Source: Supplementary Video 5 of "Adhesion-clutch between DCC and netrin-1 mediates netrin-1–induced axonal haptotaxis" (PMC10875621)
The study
The authors culture mouse hippocampal neurons and ask how netrin-1 attached to the surface under an axon affects the growth and guidance of that axon. DCC is a membrane receptor for netrin-1.

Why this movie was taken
To follow DCC in axonal growth cones (the motile tips of growing axons) on two coatings. Neurons from E16.5 mouse embryos were transfected with human DCC fused to HaloTag and labelled with the fluorescent TMR ligand, so the grey signal and bright speckles report DCC-HaloTag. It was filmed by TIRF microscopy, which shows signal close to the glass. Two panels, labelled in the frames: left, a growth cone on glass coated with polylysine alone (control); right, a growth cone on glass coated with polylysine and then netrin-1. One frame every 5 s for 245 s (50 frames). No clock or scale bar is visible in the frames supplied.

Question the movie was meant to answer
How do DCC speckles in the growth cone behave over time, and does this differ between the two coatings?

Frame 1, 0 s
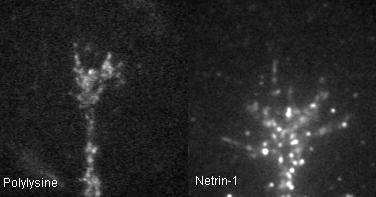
Each panel shows the tip of a hippocampal axon, where a growth cone extends filopodia from a central region that continues back into the shaft. DCC spans its plasma membrane and binds netrin-1 outside. In other work, netrin-1 brings DCC molecules together, and their cytoplasmic tails recruit kinases and actin regulators and can couple to the rearward-flowing actin network. Because netrin-1 here is fixed to the glass, bound DCC could also act as an adhesion that holds still while actin slides over it. The movie therefore asks whether DCC speckles drift, turn over or stay anchored on each coating.

At the start, the distributions already differ. On polylysine, DCC forms a fine, mottled pattern through a compact growth cone, two main forward projections and the shaft, with few distinct puncta. On netrin-1, the growth cone is more widely splayed, and DCC is concentrated in bright, compact puncta in its centre and proximal shaft, with dimmer signal along the filopodia. This fits ligand-induced clustering at the adhesive surface, but some puncta may be DCC-carrying vesicles near the membrane, and isolated spots beyond the cell outline may be shed membrane or free dye. One frame cannot separate these; expression and display contrast may also differ between the two cells.

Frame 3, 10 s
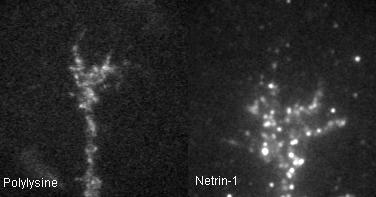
On netrin-1, part of the DCC pool now behaves as if anchored while the growth cone moves around it. The large punctum at one flank, the central pair and several puncta in the proximal shaft keep their positions for 10 s. Over the same time the dimmer membrane signal redistributes: the forward filopodium lengthens by 5 s and then breaks into spots, and a lateral one fades. This fits clustered DCC held by netrin-1 on the glass. Stillness alone does not say whether those clusters are also gripping actin from inside, since an engaged clutch and an unlinked adhesion would both sit still. The pool is not frozen, since one central punctum is lost by 5 s and new ones appear by 10 s near the front and along a side filopodium, through clustering, vesicle arrival or membrane settling onto the glass.

On polylysine, the mottled DCC pattern rearranges from frame to frame and few speckles can be followed, suggesting mobile receptor, while one filopodium extends forward.

One caution: a spot outside the netrin-1 cell is equally still, so immobility alone does not prove receptor anchoring in a living membrane.

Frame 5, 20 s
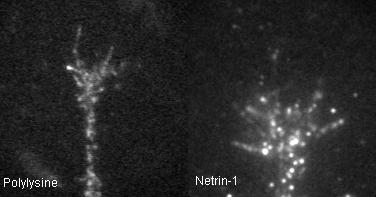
On netrin-1, DCC puncta now separate into a long-lived and a short-lived population. The large flank punctum, the central pair and several shaft puncta have held their positions for 20 s, as expected if they are anchored to the coating. The bright front punctum is gone by 15 s, one on the side filopodium is gone by 20 s, and a new one appears near the front at 20 s. These abrupt changes could be clusters dispersing, vesicles passing, or membrane leaving and re-entering the illuminated layer. By 20 s a continuous lateral filopodium joins the still flank punctum. That punctum may serve as its adhesive base, though the filopodium may simply have settled onto the glass.

On polylysine, the two forward filopodia straighten and extend slightly, while the fine DCC pattern keeps reshuffling. A DCC spot visible by 15 s at the tip of a short lateral projection brightens at 20 s, so concentrated DCC does not require the netrin-1 coating; how long it persists in one place is the useful comparison.

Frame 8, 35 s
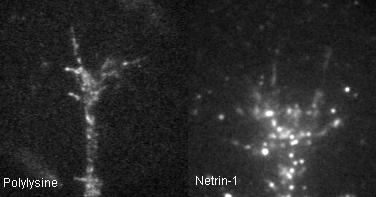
On netrin-1, the stable DCC puncta outlast changes in the membrane around them. The flank punctum, the central pair and several shaft puncta have now stayed in place for 35 s, while the filopodium beside the flank punctum breaks up by 25 s and only partly returns as fragments. This weakens my earlier idea that the punctum is simply that filopodium's base, and fits receptor held by the coating independently of local protrusion. The central haze comes and goes over the fixed puncta, probably as membrane approaches and leaves the glass. Bright puncta turn over quickly at the front, where one is lost by 25 s and another appears at 35 s, yet a dimmer punctum at the centre of the front has not moved since the start, so the front is not uniformly unstable.

On polylysine, protrusion is also active: a side filopodium extends by 35 s as the neighbouring forward one shortens or folds. The bright DCC tip spot on the lateral projection dims at 25 s but is bright again at the tip by 30-35 s, shifting a little as the projection moves. DCC can therefore stay enriched at a tip here for at least 20 s; what it lacks is a fixed position.

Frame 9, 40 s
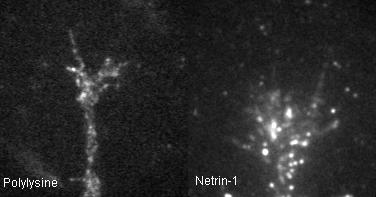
On netrin-1, the growth cone redistributes much of its DCC within 5 s while the anchored set stays put. The flank punctum, the central pair and most shaft puncta have now held for 40 s, though one shaft punctum dims and another appears beside it. The front punctum that arrived at 35 s is already gone, and two bright, elongated DCC structures appear in the central and forward region, with a compact punctum beside the central pair. Elongation suggests tubular carriers, membrane folds or clusters moving during the exposure. The lost punctum could have moved rearward into one of them, but 5 s sampling cannot show this. The isolated spots are not uniformly still or constant either: one holds, but another dims.

On polylysine, the longer side filopodium shortens as DCC-containing membrane thickens near its base, consistent with withdrawal, and a short lateral projection disappears. The fine DCC pattern reshuffles again without comparable long-lived puncta.

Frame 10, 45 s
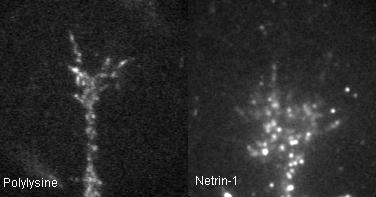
On netrin-1, the two bright, elongated DCC structures are short-lived, and their loss within 5 s leaves several dimmer puncta at or near the same sites. This could be tubular carriers breaking up or passing through, or folded membrane flattening; neither cluster splitting nor vesicle fusion is resolved. The flank punctum, central pair and most shaft puncta persist to 45 s, but a bright punctum immediately beside the pair is lost. Another, faint at 40 s, brightens in place between the pair and the flank punctum, so compact DCC can build up without visible transport. The membrane keeps remodelling: a thin forward filopodium becomes visible, another fades, and a short curved process appears beside the unmoved flank punctum.

On polylysine, the side filopodium straightens and reaches outward again as its thickened base thins, so the withdrawal I described was brief and partial. DCC there becomes more beaded, but these beads do not yet show comparable persistence.

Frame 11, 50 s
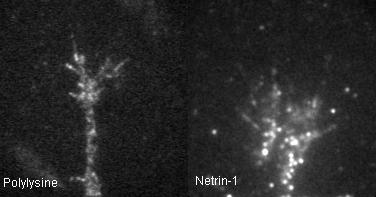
On netrin-1, DCC builds up around its anchored set rather than displacing it. The flank punctum, the central pair and most shaft puncta hold to 50 s, while the pair swells into one brighter cluster, a punctum appears beside it, and two more appear among the shaft puncta. This could be vesicle delivery, local clustering, or closer membrane contact with the glass. The punctum that brightened in place at 45 s now dims, so in-place buildup does not guarantee long residence. Front puncta change again, and the curved process beside the flank punctum disappears. Opposite, a thin filopodium now runs continuously to a still punctum, which could mark its adhesive base. A new bright spot lands well outside the cell, so abrupt arrival, like immobility, is not unique to receptor in the growth cone.

On polylysine, the forward filopodium thins at its tip as DCC brightens near its base, consistent with partial withdrawal or rearward flow. Short lateral projections extend from the growth cone's side and the shaft, so protrusion continues without comparably persistent puncta.

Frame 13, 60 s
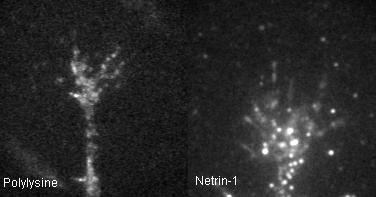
On netrin-1, the central growth cone gains concentrated DCC while its anchored scaffold holds. The flank punctum, central pair and most shaft puncta persist to 60 s, although one shaft punctum is lost by 55 s. A punctum between the pair and the flank is bright again at 55-60 s, near but not exactly where one stood at 45 s. The anchored puncta wander much less than this, so it may be a second cluster or vesicle at a favoured place rather than one site reloading. A larger punctum appears ahead of the pair at 60 s, by clustering or vesicle arrival. Two compact front puncta last 5-10 s, yet a dimmer one behind them holds throughout, so position alone does not set lifetime. The filopodium running to the opposite still punctum fragments without moving it, weakening my adhesive-base reading, while thin filopodia appear at the front.

On polylysine, the forward filopodium shortens or lifts as a short neighbouring projection disappears, and DCC thickens at their base, consistent with partial withdrawal. Two beaded filopodia spread opposite, but their beads still shift between frames.

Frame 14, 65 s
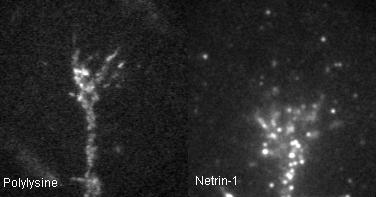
On netrin-1, concentrated DCC becomes weighted toward the rear of the growth cone while its anchored set holds. The flank punctum, central pair and most shaft puncta keep their positions to 65 s. The large punctum that appeared ahead of the pair at 60 s fades to a diffuse patch, and the one between the pair and the flank punctum is lost again, so concentrated DCC there is short-lived each time it appears. Meanwhile the pair gains a third lobe, and puncta just behind it and in the shaft brighten in place. Rearward vesicle transport could link these losses and gains, but no punctum can be tracked between them; membrane settling closer to the glass is an alternative. Thin front filopodia fade, and an elongated DCC structure sharpens near the flank side, still without displacing its neighbours.

On polylysine, the forward filopodium reappears as a thin extension beyond its bright base, so its earlier loss was reversible shortening or lifting. The opposite filopodia's beads merge into streaks, consistent with mobile receptor rather than fixed clusters.

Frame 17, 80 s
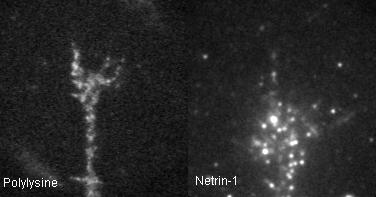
On netrin-1, DCC sites at the growth cone's periphery now behave like the anchored central set. The flank punctum, the original pair and most shaft puncta hold to 80 s, and the pair's third lobe is gone by 70 s. A punctum on the opposite side flares at 70 s as a tapered process runs outward from it, then dims without moving as that process fragments. This fits a fixed site briefly gaining receptor or membrane contact. The elongated structure near the flank side fades by 70 s, but the compact punctum at its rear end stays put through 80 s, so a transient structure can leave or unmask a stable cluster. At 80 s the brightest punctum appears near the front, in line with a thin forward process, so the rear weighting at 65 s was temporary. Its abruptness suggests vesicle arrival or membrane settling.

On polylysine, bright spots at the forward filopodium's base (70 s) and on a lateral projection (75 s) each fade within 5 s, while the opposite filopodia curve and shorten.

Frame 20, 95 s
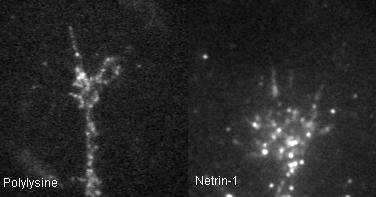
On netrin-1, anchored DCC sites hold through another round of membrane remodelling. The flank punctum, central pair and most shaft puncta persist to 95 s, although the pair is embedded in a brighter patch by then. The very bright front punctum of 80 s is gone by 85 s, and another, farther forward, is bright only at 90 s. Two dimmer front puncta have meanwhile kept their places since the first 10 s, so brief bright arrivals and long-lived sites share the same region. At 90 s a lateral filopodium lines up with the compact peripheral punctum and a streak through the pair, as if a membrane fold or actin bundle crosses these fixed sites. By 95 s the filopodium is reduced to an outer fragment, yet the punctum at its former base has not moved. DCC could still aid adhesion there, but its position does not depend on a visible filopodium.

On polylysine, the forward filopodium extends abruptly between 90 and 95 s, thin and beaded above a brightened base. The opposite filopodia curve into a loop, and the shaft's side projection fades. A short lateral projection low on the growth cone keeps a DCC-rich streak in about the same place through these frames, dimmer than at 75 s, while most of the fine pattern still reshuffles. Local enrichment can last here, but few compact puncta do.

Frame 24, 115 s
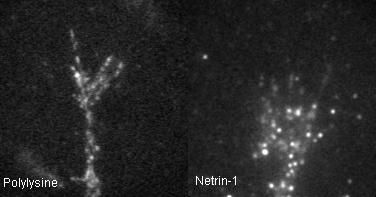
On netrin-1, DCC holds its main sites while the amount of receptor at them changes. The flank punctum, several interior puncta and the shaft row stay in place through 115 s, although the outermost of the row dims at the end. One member of the central pair is lost by 100 s; the other stays, through a flare at 110 s with a streak toward the side, and by 115 s sits as a single compact punctum beside haze. At 110 s a lateral filopodium starts at a dim punctum; by 115 s the filopodium has gone and that punctum is bright. This is a new site, a few punctum widths farther out than the peripheral punctum that has held since the start and is still bright beside it. Receptor may be clustering there on the coating as membrane withdraws, or a vesicle may have arrived. A front punctum stays bright from 100 to 105 s, then dims in place, so not every front site empties within one frame.

On polylysine, the looped filopodia were two separate processes: they part by 105 s and straighten outward by 115 s. Their DCC beads still rearrange, and the shaft's side projection returns. The DCC-rich lateral projection low on the growth cone brightens again at 105-110 s, then breaks up by 115 s.

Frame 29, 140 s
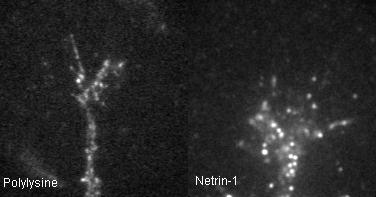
On netrin-1, a filopodium grows out from a newly formed DCC site as an older site nearby empties. The outer peripheral punctum that appeared at 115 s stays put as a short process emerges beside it at 120 s, lengthens through 130 s and still runs continuously from it at 135 s. By 140 s only the outer part is visible, probably because the inner part lifted or lost receptor. The original peripheral punctum, a little closer to the growth cone centre, had held since the start; it dims from 120 s and is gone by 140 s without moving. Concentrated DCC has thus been re-established farther out along the filopodium's line, as a growth cone would do in building a new foothold, though direct transfer of receptor is not seen. The outermost shaft punctum is also lost by 120 s. The flank punctum, interior sites and the remaining shaft puncta hold, while a front pair appears at 125 s, becomes one spot and is gone by 135 s. Two long-still spots outside the cell disappear by 135 and 140 s, so fixed material can also detach or bleach abruptly.

On polylysine, the growth cone broadens, throws out short bright streaks at 135 s, then narrows. DCC stays enriched at the two lateral filopodial tips, which barely move, so some enrichment persists here, while beads behind them reshuffle.

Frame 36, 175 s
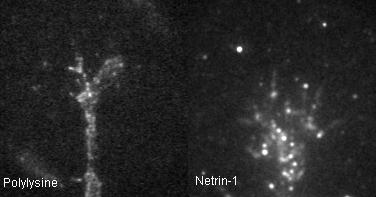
On netrin-1, DCC keeps its fixed sites while the filopodium that grew from one of them fades. The process briefly runs continuously from the peripheral punctum again at 145 s, then thins to faint fragments, yet the punctum stays put through 175 s. The receptor site thus outlasts the protrusion, as expected if the coating rather than the filopodium's actin holds it. The flank punctum and several interior puncta also hold. A compact punctum settles in the centre by 160 s and stays to 175 s, so long-lived sites can still form. Other DCC-rich structures are brief: an elongated one outside the flank punctum at 150 s, another in the shaft at 160 s, and a very bright front punctum at 170 s. At 175 s a similarly bright spot appears beyond the cell; the two cannot be linked.

On polylysine, the forward filopodium stays extended to 165 s, then shortens to a branched stub by 175 s as DCC brightens near its base, consistent with withdrawal carrying receptor back. The lateral filopodia broaden into a loop-like outline, probably as membrane spreads between them, without a comparable fixed array of puncta.

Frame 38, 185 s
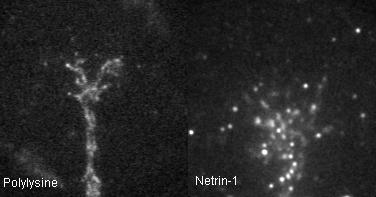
On netrin-1, anchored DCC stays put as the haze around it clears, exposing a discrete array. The flank punctum with its smaller neighbour and several shaft puncta hold to 185 s. The shaft row gains sites at 180 s that remain at 185 s, when it resolves into a clean arc, so new sites form beside old ones, probably by clustering on the coating or vesicle delivery. At 180 s filopodia run outward from the peripheral punctum opposite and past the flank side; by 185 s both have broken up or vanished. The peripheral punctum survives this but lies slightly inward of where it had been, by less than half its own width, so its hold may be less firm than that of the core sites. A front punctum dims at 180 s and recovers in place, suggesting that receptor or membrane contact returns to the same spot. Several isolated spots land outside the cell at 185 s; shed membrane or free dye could explain them.

On polylysine, the forward filopodium re-extends at 180 s, then gives way to a curved process with a bright tip, while the loop-like lateral process thins. DCC is the only label, so the same signal reports both process shape and receptor; it shows no comparable fixed array.

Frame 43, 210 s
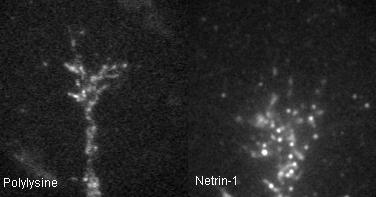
On netrin-1, most anchored DCC sites survive another cycle of membrane approach and withdrawal, but two sites now weaken. The flank punctum with its small neighbour, central puncta and much of the shaft row hold to 210 s, through haze that returns at 190 s and an elongated loop that forms over the row at 210 s. The opposite peripheral punctum flares at 190 s as processes radiate from it, then dims and continues inward; by 210 s it lies about one punctum width inside its position of 165 s. Such a slide suggests that its hold is slipping, perhaps under rearward actin force, though replacement by a closer cluster would look similar at this sampling. The front punctum that earlier recovered in place fades at 205 s and is gone by 210 s, and the outer end of the shaft arc loses a site by 195 s. Dispersal or endocytosis could explain such losses; general bleaching is less likely, because the surviving fixed puncta have not dimmed in step.

On polylysine, the forward filopodium re-extends by 195 s and is beaded and broken by 210 s, as the lateral process resolves into strands. Bright DCC spots in the shaft and growth cone base mostly last one frame.

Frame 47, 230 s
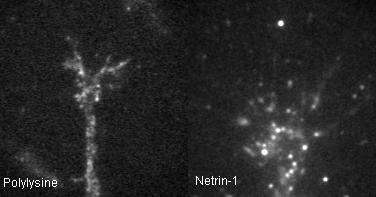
On netrin-1, DCC keeps its core anchored set while interior sites exchange. The flank punctum with its neighbour, a central punctum and the main shaft row hold to 230 s, although the loop over that row is gone by 215 s. Two interior puncta are lost by 215 s. One is the last member of the original central pair, which had kept its place for 210 s and vanished within one interval, so even a long-lived site can empty abruptly, by dispersal, uptake or loss of membrane contact. A dim neighbour of the other brightens in place and stays. The opposite peripheral punctum brightens sharply at 215 s near its 210 s position. It does not return to where it stood before 165 s, so it was either re-anchored farther in or replaced by a second cluster. At 225 s a filopodium-like streak crosses the growth cone through the central and peripheral puncta, then breaks up without displacing them. Two front puncta also persist, as they have for nearly the whole movie, so not all front sites are short-lived. Beside the shaft row, a bright punctum occupies successively more forward positions, possibly a travelling vesicle, though 5 s sampling cannot prove identity.

On polylysine, the forward filopodium shortens as its base rounds at 220 s, then re-extends; the lateral process straightens. DCC reshuffles with them, without a comparable fixed array.

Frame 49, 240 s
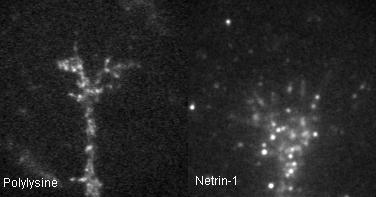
On netrin-1, DCC keeps the core of its original anchored array beneath changing membrane, although several early sites have gone. The flank punctum with its neighbour, the central cluster and the main shaft row hold to 240 s. Two streaks, probably filopodia or folds, reach forward near the cluster at 235 s and fade by 240 s, when diffuse signal fills the growth cone centre, consistent with membrane settling onto the glass. The opposite peripheral punctum keeps its new, more inward place with only slight jitter, as a beaded filopodium runs outward past it and disappears. A front punctum becomes distinct at 235 s and persists, while a rear shaft punctum dims and then brightens in place, so sites can form or regain signal without visible transport. The possible travelling vesicle stops advancing and dims, weakening a case for sustained transport.

On polylysine, the forward filopodium shortens, then regrows a thin tip as DCC-rich membrane spreads sideways near its end. The lateral process breaks into beads and a bright shaft spot appears at 240 s, but DCC still shows no comparable fixed array.

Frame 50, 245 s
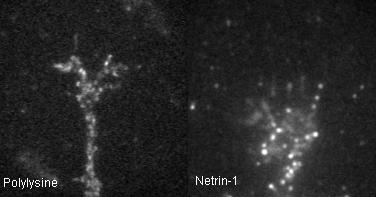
On netrin-1, DCC finishes the movie still anchored at its main sites while the growth cone's looser pool reorganises. The flank punctum with its neighbour, two central puncta, the opposite peripheral punctum and most of the shaft row hold to 245 s. A third central spot is lost, and the diffuse patches near the peripheral punctum give way to discrete puncta, as would follow from receptor clustering there or overlying membrane lifting away. A new front punctum lines up with two already present, perhaps along one filopodium, and the shaft row gains a rear site. The brightest spot outside the cell drops out abruptly.

On polylysine, the sideways membrane narrows to a streak, mottled DCC fills the filopodial base, and the bright shaft spot of 240 s is gone.

Overall, surface netrin-1 probably holds clustered DCC in long-lived, exchangeable sites. About eleven puncta kept one place for essentially the whole movie on netrin-1, whereas none was followed at a fixed place for even 120 s within the polylysine cell, where DCC mostly rearranges between frames. One cell per coating cannot establish the cause, and no netrin-1, membrane or adhesion marker tests it directly.

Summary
Growth cones carry DCC in a membrane that actin continually extends and withdraws. Netrin-1 fixed to the glass probably captures part of this DCC in compact clusters, while the remaining receptor stays mobile. On netrin-1, about eleven puncta (the flank punctum and its neighbour, three interior ones, one at the front and several in the proximal shaft) occupy the same places from 0 to 245 s, while filopodia and haze come and go. Other sites exchange. One member of the central pair is lost by 100 s and the other holds until 210 s, then vanishes by 215 s. The shaft row loses outer members and gains rear ones. The peripheral punctum opposite the flank is two successive sites: an inner one from 0 to about 120 s, and an outer one that appears by 115 s, stays still to 165 s, then lies about one punctum width farther in by 210 s. Bright front arrivals often last only 5-10 s, although two dimmer front puncta hold for nearly the whole movie. On polylysine, DCC stays finely mottled and rearranges between frames as filopodia extend, shorten and curve. Neither axon clearly advances.

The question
The movie answers partly. The bright DCC speckles behave differently in these two growth cones. Among the brightest, about 89% on netrin-1 are found again in place 5 s later and 69% after 60 s, against 36% and 26% on polylysine, where a dense pattern gives some matches by chance. Dim speckles persist no better on netrin-1 (about 25% after 5 s, against 30%), so the difference lies in a clustered subset rather than in all the DCC. On polylysine, DCC does stay enriched for tens of seconds on some lateral projections and tips, but the spots flicker and shift. No net rearward movement of DCC was detectable on either coating, though speckles that rearrange within 5 s could hide it. In the paper's companion actin movie, filopodial actin features clearly shift rearward on polylysine and less on netrin-1. This fits netrin-1 immobilising DCC. With one cell per coating, possible differences in expression and contrast, 5 s sampling and no adhesion marker, the movie cannot establish the cause or whether the clusters transmit force.

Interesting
First, concentrated DCC is re-established farther out. A new punctum lights up beyond the original peripheral one at 115 s, a filopodium grows from it (120-135 s), and the inner one fades by 140 s. This may be a new adhesion made as the old one is released, and the outer punctum's later inward shift could be slippage under actin pull. I am sure of the order, moderately sure of the shift (replacement by a closer cluster is possible) and unsure of the cause. Imaging actin and DCC together at 1 s, with and without myosin inhibition, would test it.

Second, DCC puncta line up, in a shaft arc at 185 s and a forward row at 245 s. Clusters may form along actin bundles or a membrane edge and outlast them. The alignment is clear, its origin a guess; imaging actin and membrane with DCC, then perturbing actin, would test it.

Third, isolated spots outside the cell occur almost only around the netrin-1 growth cone. A few stay still for minutes, and about three dozen flash up for 20 s or less, whereas no comparable flashes were detected outside the polylysine cell. They could be shed DCC-bearing membrane caught by netrin-1, or free dye. Bright flashes are several times denser over the netrin-1 cell, so most belong to it, but some brief front puncta may be such landings. My confidence in their identity is low. Untransfected, dye-treated cultures, cell-free netrin-1 glass and a membrane marker would distinguish these.

